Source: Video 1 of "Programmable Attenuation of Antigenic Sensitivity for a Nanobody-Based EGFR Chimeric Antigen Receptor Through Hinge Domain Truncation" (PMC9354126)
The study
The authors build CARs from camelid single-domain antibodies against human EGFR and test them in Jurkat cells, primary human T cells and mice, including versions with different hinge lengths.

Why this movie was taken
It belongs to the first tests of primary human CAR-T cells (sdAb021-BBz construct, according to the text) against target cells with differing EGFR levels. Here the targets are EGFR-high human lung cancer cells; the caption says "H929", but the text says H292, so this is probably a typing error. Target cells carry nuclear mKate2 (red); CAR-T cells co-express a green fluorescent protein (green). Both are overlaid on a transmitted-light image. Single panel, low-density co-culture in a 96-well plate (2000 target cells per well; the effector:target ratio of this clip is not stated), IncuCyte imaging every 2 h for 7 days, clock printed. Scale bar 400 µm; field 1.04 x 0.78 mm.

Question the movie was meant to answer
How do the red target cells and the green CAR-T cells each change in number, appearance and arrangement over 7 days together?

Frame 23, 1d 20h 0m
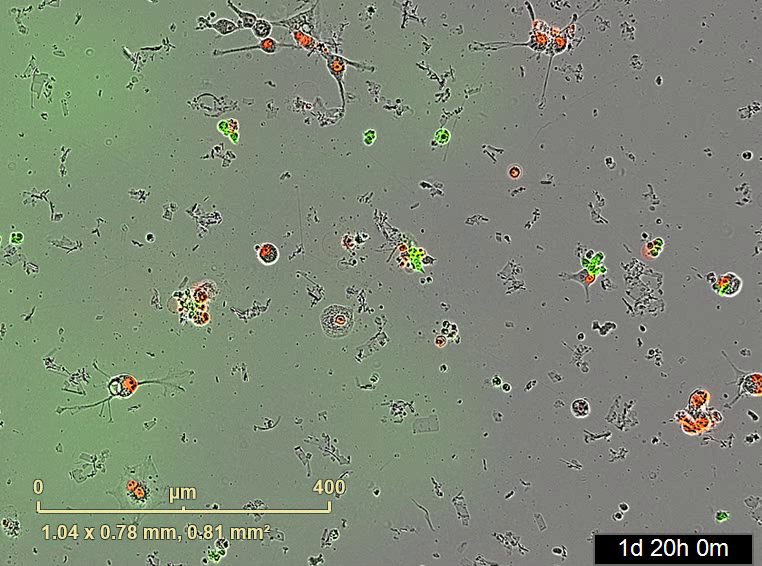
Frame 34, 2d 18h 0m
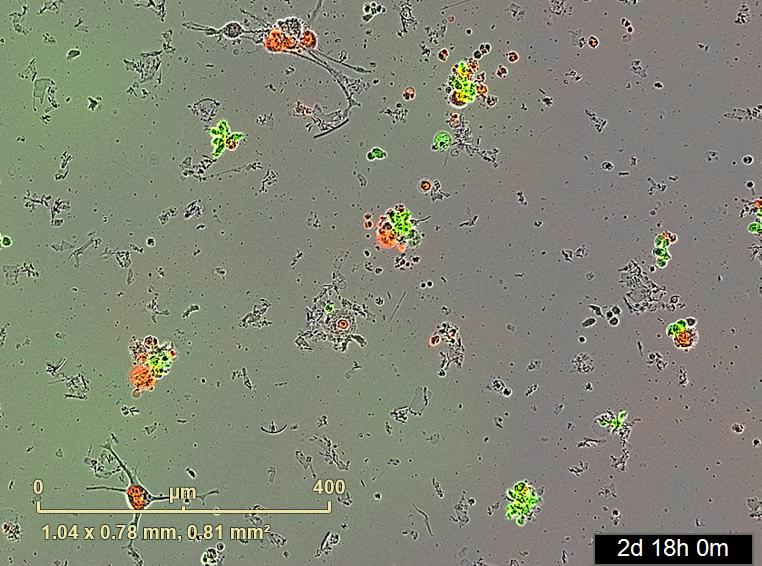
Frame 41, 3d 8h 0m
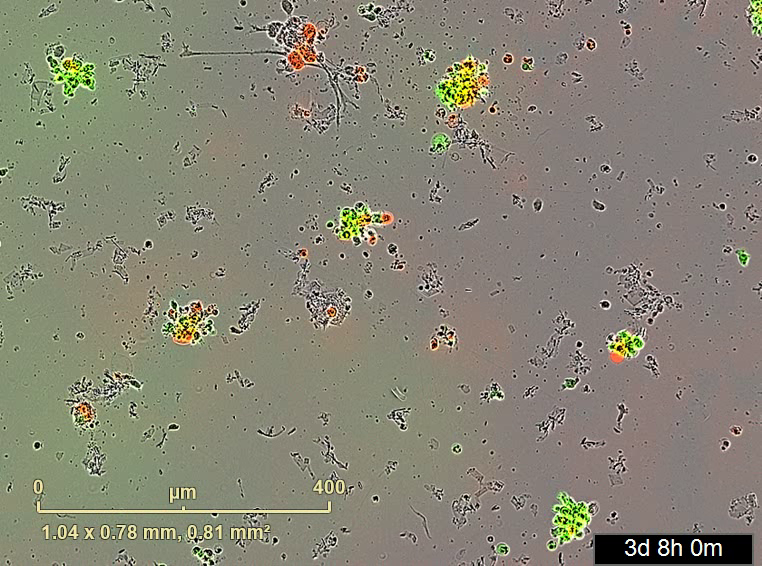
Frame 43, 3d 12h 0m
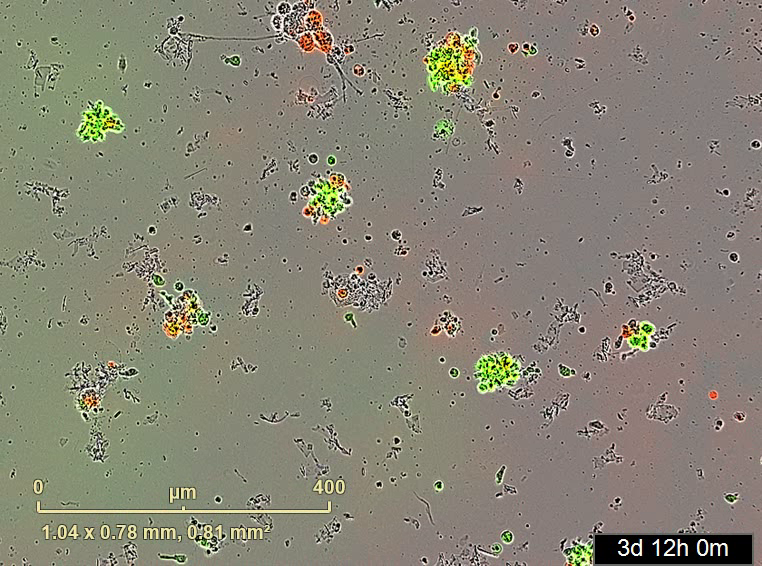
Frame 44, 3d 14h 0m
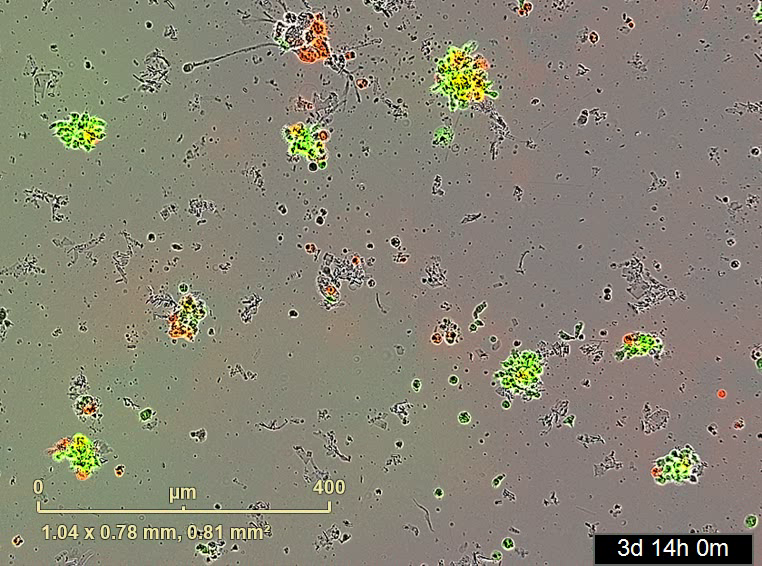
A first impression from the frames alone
A T-cell cluster keeps enlarging for about a day after its visible target is gone. Frames: the target in this cluster is a pale ghost by 54-56 h. The cluster then carries little or no mKate2, yet goes from a small group at 56 h to a much larger rosette by 72-80 h. No comparably large merger with it is evident in the sampled frames. Inference: one antigen encounter may start a programme of several divisions that continues without more target. Established knowledge: T cells can continue programmed division after brief stimulation. Recruitment of single cells, or flattening of the cluster, remains possible.

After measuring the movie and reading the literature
T-cell cluster grows after kill, perhaps partly merging
One cluster of engineered T cells roughly doubles in the day after its labelled cancer cell bursts, but a neighbouring T-cell group probably joins it, a trace of the dead cell stays inside, and its cells were already multiplying before contact in medium containing a T-cell growth factor.

Does one antigen meeting keep a CAR-T cluster growing? The movie cannot say: it lacks a division reporter, an EGFR label, and wells without antigen or IL-2. What it shows concerns one cluster.

The growth is real. About five green cells reach a red H292 cell at 42-44 h and carry it off; it balloons at 50 h and no free red body remains by 58 h. From 56 to 82 h the cluster's green rises 2.3-fold, then it sheds single cells.

Several measurements weaken the inference. The largest step, between 70 and 72 h, coincides with the disappearance of a nearby group of three or four T cells fresh from killing a nearly unlabelled cell. Its signal equals 27% of the whole rise; the joining itself falls between frames. These T cells were also multiplying earlier: one cell at 16-22 h had become four or five by 36-40 h with no red target attached. And the pace slows once the target is gone, from about 13 h to 22-27 h per doubling, while a second cluster holding on to an orange target doubles about every 14 h. That favours antigen sustaining growth, although with one cluster each.

One check went against my own first reading. I had taken the yellow in the cluster as retained target. A rosette in the MCF7 movie with no visible target has nearly the same overall red/green ratio. Only a small strongly red patch survives, in 8 of 10 frames against 0 of 12 in that rosette. The first reader's 'little mKate2' is therefore nearly right. Also in that reader's favour, growth is still 1.9-fold without the candidate merger.

Other movies show that enlargement without an attached red target is not special: one chosen group with MCF7 (2.3-fold in 34 h) and one with EGFR-negative Raji, which then disperses; SKOV3 is ambiguous. In bulk, green area rises about 9-fold by 48 h with Raji and 15-fold with H292, then diverges.

The paper's Methods give 20 U/mL IL-2 but call the cells resting. Fig 1H plots bulk green rising with H292 and, less, with Raji. Supplementary Figs 2 and 6 add EGFR levels and still images. No single cluster is analysed.

Division after antigen removal is established in mouse CD8 clones (PMC5121331). I put mixed IL-2- and antigen-supported division plus joining at about 70%, an antigen-started programme as main driver at 15%. Ten-minute imaging with a division reporter and IL-2-free wells would decide. Interest is low.

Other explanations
1. A programme of divisions started by one encounter and continuing without antigen. For: 1.9-fold growth after the free target is gone with only a trace left (n = 1). Against: division began before this contact; pace slows after target loss; IL-2 is present; similar 2.3-fold growth in an MCF7 rosette without visible target. About 15% as main driver.
2. Growth purely by joining. For: 1 candidate merger, 1 free cell gone at frame 32, a visible merger in SKOV3. Against: known joiners give about 27%. About 7%; unseen arrivals remain possible.
3. Antigen from retained debris or from unlabelled targets. For: small red patch in 8 of 10 frames; a nearly unlabelled cell is killed nearby. Against: the patch is only 0.3-4% of pixels, nuclear mKate2 does not report EGFR. About 5% as main driver.
4. Flattening or brighter GFP per cell. For: display scaling, cluster spreads at frames 32-33; green before contact (18 to 29, frames 19-22) rises faster than plausible division, so brightness per cell or packing does change. Against: more cell outlines by frames 37-41, and many cells are then shed. About 3%.

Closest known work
PMC5121331 (opened in passages), nearest: mouse OT-I CD8 cells are stimulated, sorted before first division into culture without peptide, and clones keep dividing to a shared division destiny, with IL-2 and costimulation adding divisions. Same: division after antigen is removed. Differs: true antigen removal and division dyes. What is left as new here is only one human CAR-T example in a co-culture movie, not cleanly separated from IL-2 or merging.
PMC7669268 (opened in passages): CTLs and human CAR-T cells engaging targets recruit distant T cells via CCL3/CCL4. Same: T cells converge. Differs: tumouroids, recruitment rather than growth.
PMC6143661 (opened in passages): activated CD8 cells aggregate through LFA-1/ICAM-1. Same: T-cell clusters. Differs: about retention in tumours.
PMC6426761 and PMC7014796 (search openings only): CD8 family size from inherited division and death times; model of CAR-T proliferation in killing assays.

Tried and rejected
Drift, duplicate frames and segmentation jumps as cause of growth: rejected. Neighbour group gone elsewhere: no green object of its size seen near at frame 37 except the enlarged cluster and a separately tracked red-carrying one; dispersal as dim single cells not excluded. Yellow as proof of much retained target: withdrawn after a target-free MCF7 rosette gave nearly the same overall red/green; only the small >0.9 patch survives. A check green areas were contaminated by red-cell rims, so a check is used. A second H292 cluster was tested as a repeat: it keeps its orange target cell for most of its growth, so it does not test growth after loss. Searches on single-encounter CAR-T division timing gave no direct match. Mock movie not opened: mock cells are not green.

